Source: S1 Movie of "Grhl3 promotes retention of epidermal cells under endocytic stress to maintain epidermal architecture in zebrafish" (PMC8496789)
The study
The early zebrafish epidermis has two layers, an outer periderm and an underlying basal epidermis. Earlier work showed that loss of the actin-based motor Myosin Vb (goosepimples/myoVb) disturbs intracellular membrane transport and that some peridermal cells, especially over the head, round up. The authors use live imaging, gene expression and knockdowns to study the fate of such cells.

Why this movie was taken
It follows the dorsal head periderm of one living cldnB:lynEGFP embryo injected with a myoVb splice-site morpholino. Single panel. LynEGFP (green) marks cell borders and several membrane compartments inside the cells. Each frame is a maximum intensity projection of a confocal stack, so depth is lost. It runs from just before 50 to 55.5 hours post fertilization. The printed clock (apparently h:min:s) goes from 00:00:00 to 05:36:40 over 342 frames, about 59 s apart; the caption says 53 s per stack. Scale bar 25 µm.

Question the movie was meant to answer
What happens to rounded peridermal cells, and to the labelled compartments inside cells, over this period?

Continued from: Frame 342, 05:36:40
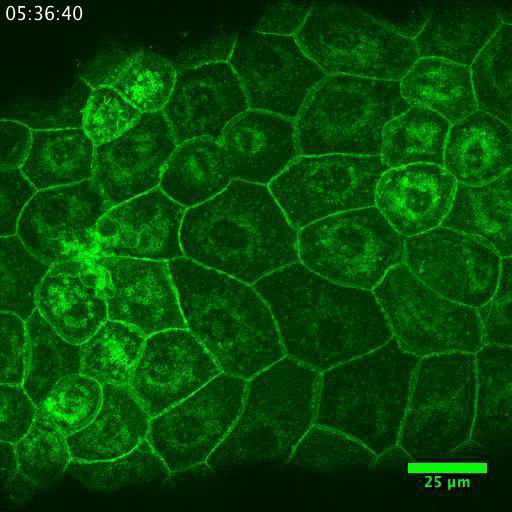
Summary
The periderm is a barrier of joined flat cells. Myosin Vb is thought to return recycled membrane to their surfaces. In this morphant, contracted cells packed with lynEGFP compartments sit among broad polygons from the start, within a sheet that shows no gap. Over the next five and a half hours, with unrecorded pauses of about 26 and 12 minutes, the rounded cells mostly stay and remodel. Outlines become circular, then angular again (for example, the near-side middle cell by 04:09). Membrane gathers where corners retract, such as the two outer corners at 03:57, and often but not always resolves. Compartments shift between rings, coarse clumps and packed interiors.

One near-side cell, already overlapping its neighbours by 02:09, keeps a smooth outline until 05:04:52. It blebs from about 05:06, splays into lobes by 05:12–05:16, sheds a hollow fragment at about 05:25 and ends as a clinging remnant at 05:36, while neighbouring borders meet around it. Probably the neighbours close the sheet beneath it. A flat cell enters mitosis at about 04:51–04:54, and its border pinches inward from about 05:28.

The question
This movie answers the question partly. Most rounded cells are retained throughout (compare 00:00, 03:57 and 05:36), and none lastingly flattens. One rounded cell is probably extruded while breaking up (05:05–05:36), so loss is possible and, once begun, takes at least half an hour. Overlap with neighbours does not by itself predict loss, because the lower near-side rounded cell also overlaps at 04:28 and stays.

Compartments stay abundant and keep rearranging, without steady accumulation or clearance. Field-wide brightness changes of about a tenth (00:42–00:47, 02:10, 03:50–04:09) prevent firm intensity comparisons. In the study's control movie at 36–38 hours, periderm cells stay flat with sparser compartments for over two hours, which fits a Myosin Vb effect, but that embryo is younger. The frames cannot show whether retained cells leave later or whether the lost cell was apoptotic.

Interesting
1. LynEGFP patches form where corners retract. Some then disappear (00:00–01:51; the upper outer corner, 03:41–04:38), but the lower outer corner's patch lasts from 03:34 to the end. Shrinking contacts may fold surplus membrane faster than endocytosis removes it. The association is fairly secure, the mechanism uncertain. In other work, reducing endocytosis restores periderm cell size in myoVb-deficient embryos (PMC4169241). Test: image lynEGFP with a junction marker and an endosome marker at higher axial resolution, with and without acute endocytosis inhibition.

2. Hollow bodies 1–2 µm across occur from the start in two less contracted cells, and from at least 04:09 to the end in the contracted middle cell. Endosomal swelling may therefore be separate from rounding. Confidence is moderate, since depth affects visibility. Test: label Rab5, Rab7, Rab11 and lysosomes, score swelling against cell shape in stacks, and compare control embryos.

3. A flat cell divides near the extruding cell, but its perinuclear ring breaks down at about 04:51–04:54, more than ten minutes before the first bleb. The visible extrusion therefore cannot have triggered its entry into mitosis; earlier tension changes could still link the two, and with one event coincidence is as likely. Test: ablate single rounded cells and time nearby divisions with a cell-cycle reporter.

